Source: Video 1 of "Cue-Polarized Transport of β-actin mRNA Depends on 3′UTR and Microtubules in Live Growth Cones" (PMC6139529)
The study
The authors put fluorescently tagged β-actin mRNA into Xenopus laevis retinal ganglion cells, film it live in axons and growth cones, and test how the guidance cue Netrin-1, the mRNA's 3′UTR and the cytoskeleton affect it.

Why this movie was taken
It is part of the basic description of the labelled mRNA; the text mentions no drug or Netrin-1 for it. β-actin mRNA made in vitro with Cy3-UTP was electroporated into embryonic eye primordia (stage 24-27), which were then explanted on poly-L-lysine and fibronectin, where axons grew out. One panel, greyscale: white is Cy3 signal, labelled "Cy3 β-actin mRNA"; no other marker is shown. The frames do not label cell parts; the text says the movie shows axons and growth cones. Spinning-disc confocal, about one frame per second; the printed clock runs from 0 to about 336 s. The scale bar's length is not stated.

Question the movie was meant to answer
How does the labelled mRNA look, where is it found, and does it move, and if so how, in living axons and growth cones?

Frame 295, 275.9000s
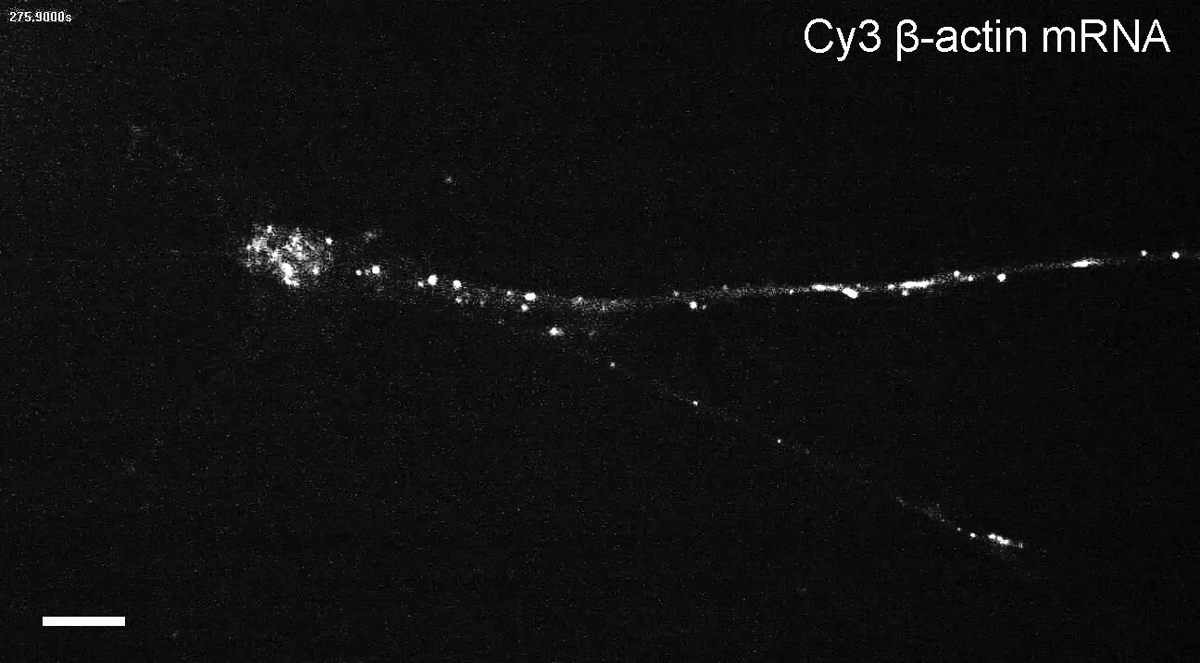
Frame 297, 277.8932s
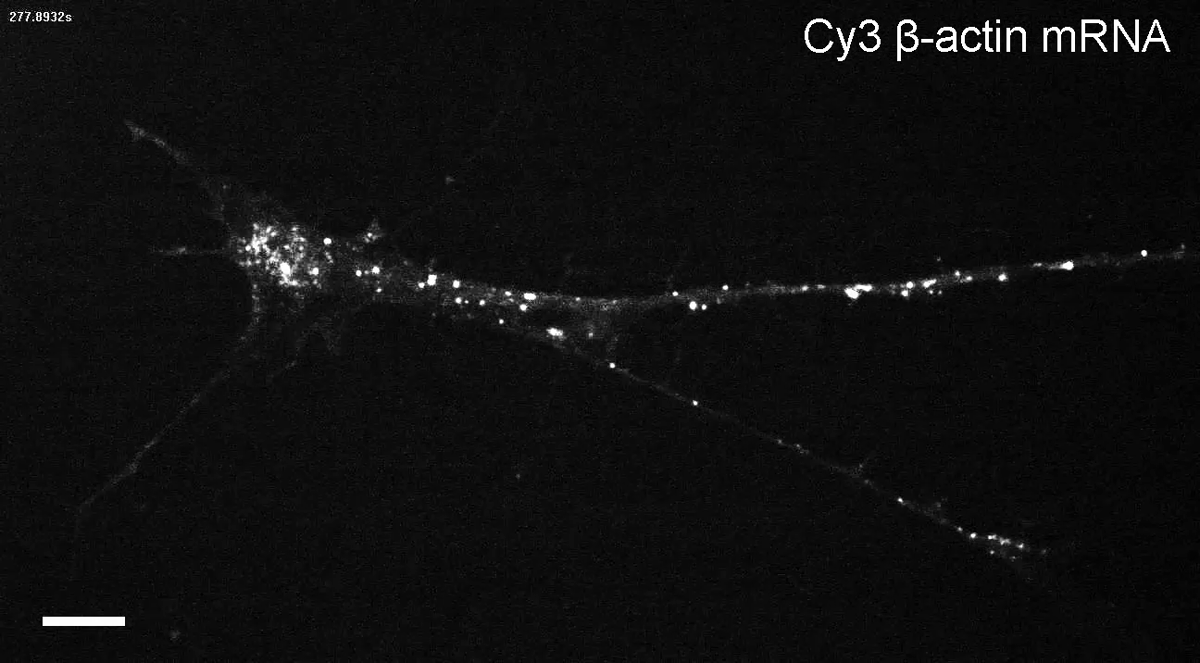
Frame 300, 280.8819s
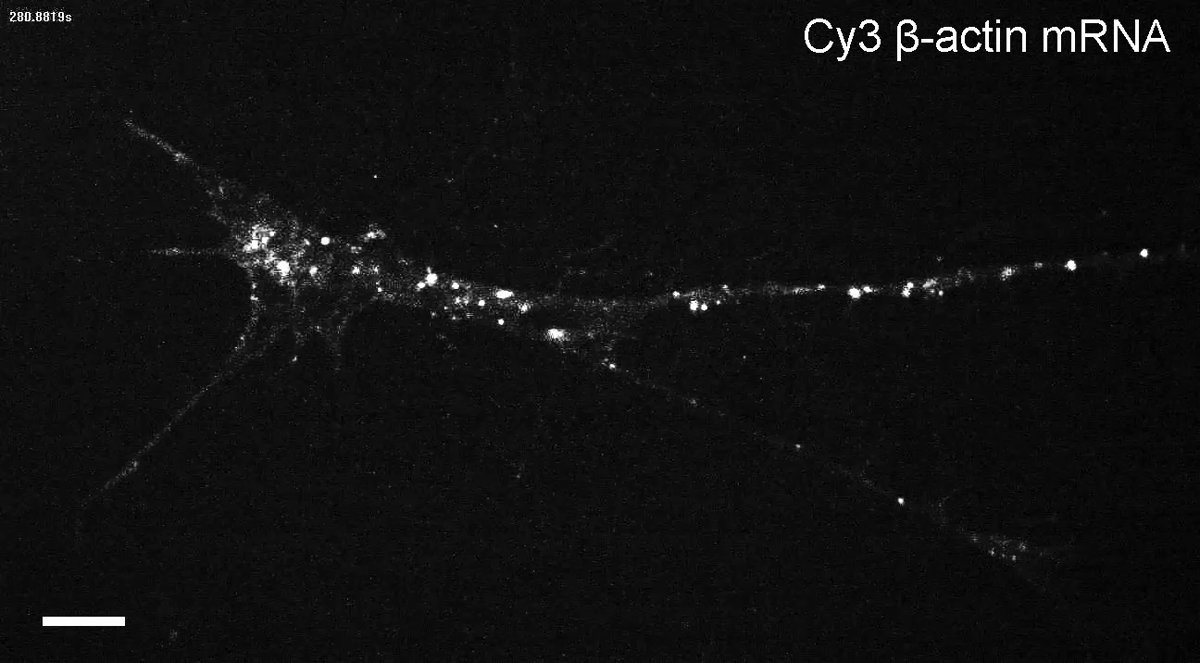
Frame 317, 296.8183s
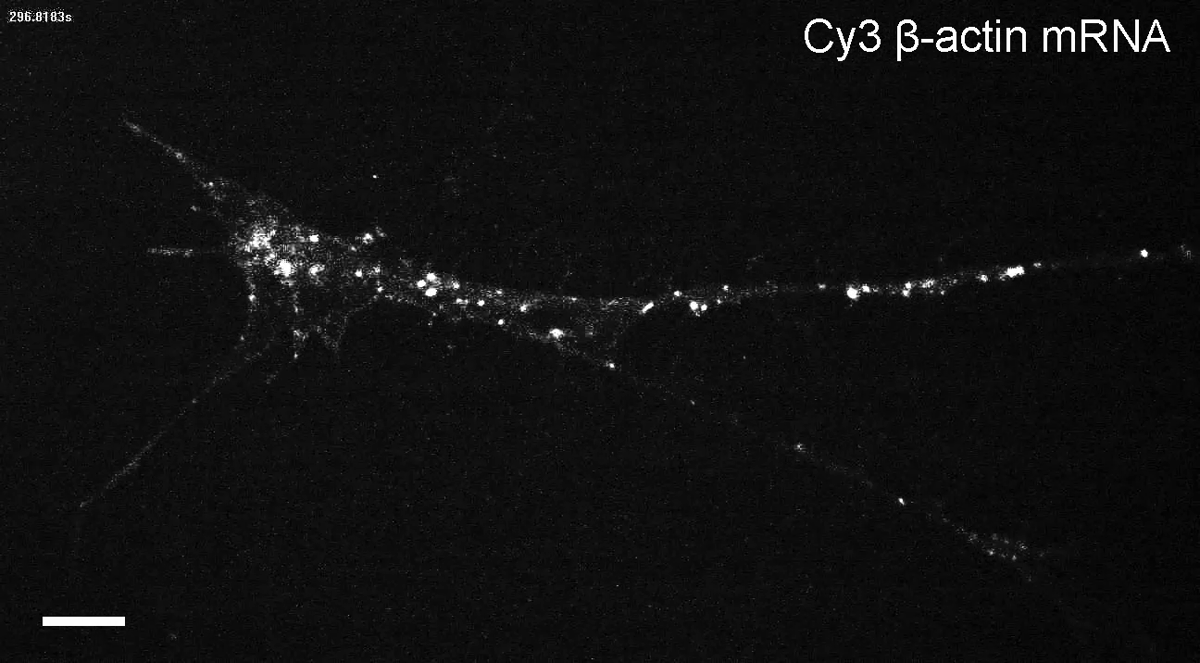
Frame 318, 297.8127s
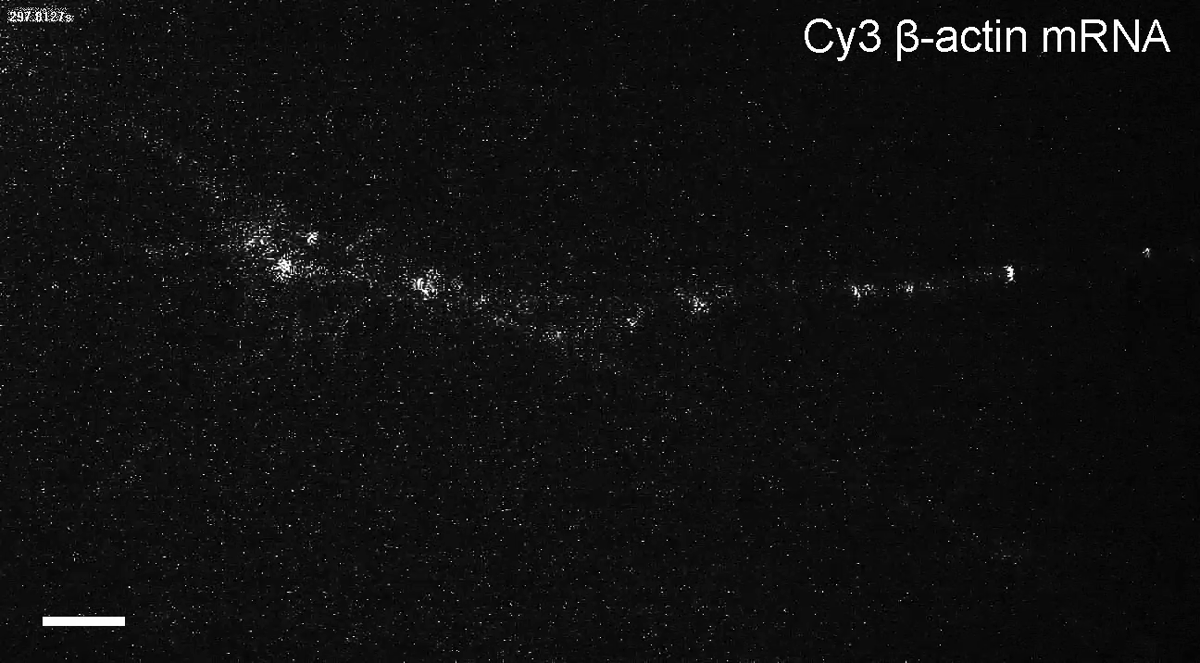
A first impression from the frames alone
A newly arrived granule creeps slowly forward while a nearby bright granule stays put. The notes describe this granule as stopping at the pool's rear edge. In later frames what looks like the same round punctum moves along the upper margin into the pool by roughly a third of a scale-bar length over about 70 s, slowing with time. A bright punctum lower in the pool barely shifts, so whole-frame drift does not explain it. This is tens of times slower than the streaked runs and much steadier than jostling. It may be a separate handover mode after motor transport, such as attachment to slowly advancing microtubules, a cortical or ER/endosome carrier, or slow myosin-based movement. None of these is labelled.

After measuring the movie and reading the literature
Granule's slow creep: hops, drift, small remainder
One RNA granule does advance about 1.4 µm after arriving in a growth cone, but about three quarters of that is two short hops plus forward drift of the cell edge it sits on; a slow remainder of about 0.3 µm, in this one granule, is unexplained.

First, what could not be tested: only RNA is labelled, so no cause can be shown, and the full sequence was followed for one granule in one cell.

The first reader saw a granule arrive at the rear of the growth cone's RNA pool and creep forward while a lower neighbour stayed still. The displacement is real. One punctum can be followed from its fast arrival to the last frame. After frame 287 it advances 23 px, about 1.4 µm, in 67 s, while the lower pool does not advance. The scale is inferred from Fig. 1B.

Two parts of the description fail. The motion is not steady: two hops of 3.7 and 8.4 px, each about 3 s, carry 12 of 23 px. A smoothly moving synthetic spot on the same background showed no such hops. The smaller hop touches degraded frames; the larger does not. And the granule is not moving alone. It sits on the upper margin, where 7 of 9 neighbouring tracks also go forward, against 2 of 15 lower down and 6 of 36 in the rear axon. Earlier in the film, 12 of 31 long upper-margin tracks creep forward by more than 1 µm. The substrate stays fixed in x, so one side of the cell is moving, not the stage.

Hops plus margin drift account for 17.5 of 23 px. That leaves 5.4 px, about 0.33 µm, and this counts against a complete explanation. Before about 285 s the granule moves between hops at about 0.4 px/s (25 nm/s) while the margin behind it moves at 0.03-0.06 px/s, and none of 7 near-margin tracks is as fast. After about 289 s granule and margin have similar speeds. A second granule arriving at the same time simply stopped, so the early creep is 1 of 2.

The best explanation is an arriving motor cargo that makes a few last short runs and then rides with its surroundings; motor and carriage are inference. A distinct slow carrier for about 17 s is not excluded, but unresolved small runs would look the same.

The paper says of this movie that granules slow, often seem anchored, and some make intermittent short runs. It does not, in the parts read, mention the margin drift. Slow bulk forward movement of microtubules and docked mitochondria is known in other neurons, and β-actin mRNA docking after transport is known in hippocampal axons. Slow tracks also occur in the three other movies tracked, without drift correction, so they show only that slow displacement is common. The finding is largely ordinary.

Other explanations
1) A distinct slow carrier (myosin, ER/endosome, advancing microtubule) after arrival. For: 0.39-0.43 px/s between hops, faster than all 7 near-margin tracks. Against: lasts under about 20 s, one granule, 1 of 2 arrivals, interrupted by hops. About 15%.
2) Stage or whole-frame drift. Against: substrate about 1 px in x over the film, rear axon median -0.005 px/s. Under 2%.
3) Identity swap. Against: one continuous bright line and steady brightness at the sampled frames; a brief merge with a dimmer spot at frames 305-308 is possible. About 5%.
4) Frame or focus defect. The smaller hop touches degraded frames; the larger does not, and other puncta shift only -1.4 to +0.3 px. About 3%.

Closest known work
PMC6139529 (source, opened in parts): nearest. Same movie; slowing, anchoring and intermittent short runs are stated. Differs: no track of this granule, no margin drift.
PMC5544698 (opened in passages): bulk forward movement of microtubules and docked mitochondria, averages 13 and 18 µm/h (about 4-5 nm/s), range defined as 1-100 µm/h. Same: slow forward movement shared by neighbours. Differs: chick and Aplysia, no RNA; here about 6-9 nm/s on one margin.
PMC9804286 (opened in passages): single β-actin mRNAs in mouse hippocampal axons switch from directed transport to diffusive or stationary and dock in actin patches. Same: arrival then docking. Differs: no slow forward creep in passages read.
PMC5563073 (opened in passages): docking of RNA granules in Xenopus retinal axons, stationary or oscillatory.
PMC3823856 (abstract only): bulk translocation in Drosophila.
Left as new: only the local margin drift carrying RNA granules and a 0.33 µm unexplained remainder, in one cell.

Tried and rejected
First synthetic control failed in three of four rows, as the tracker locked on to real puncta; redone with the real spot erased. Right substrate spot too dim frame by frame; 25-frame means used. Trackers 'shaft2' and 'bright' merged or jumped and were discarded. My first estimate that hops plus drift explain about 19 of 23 px was too generous: it counted every frame faster than 1 px/s, including one beside degraded frames. Re-measured, it is 17.5 of 23.0 px.

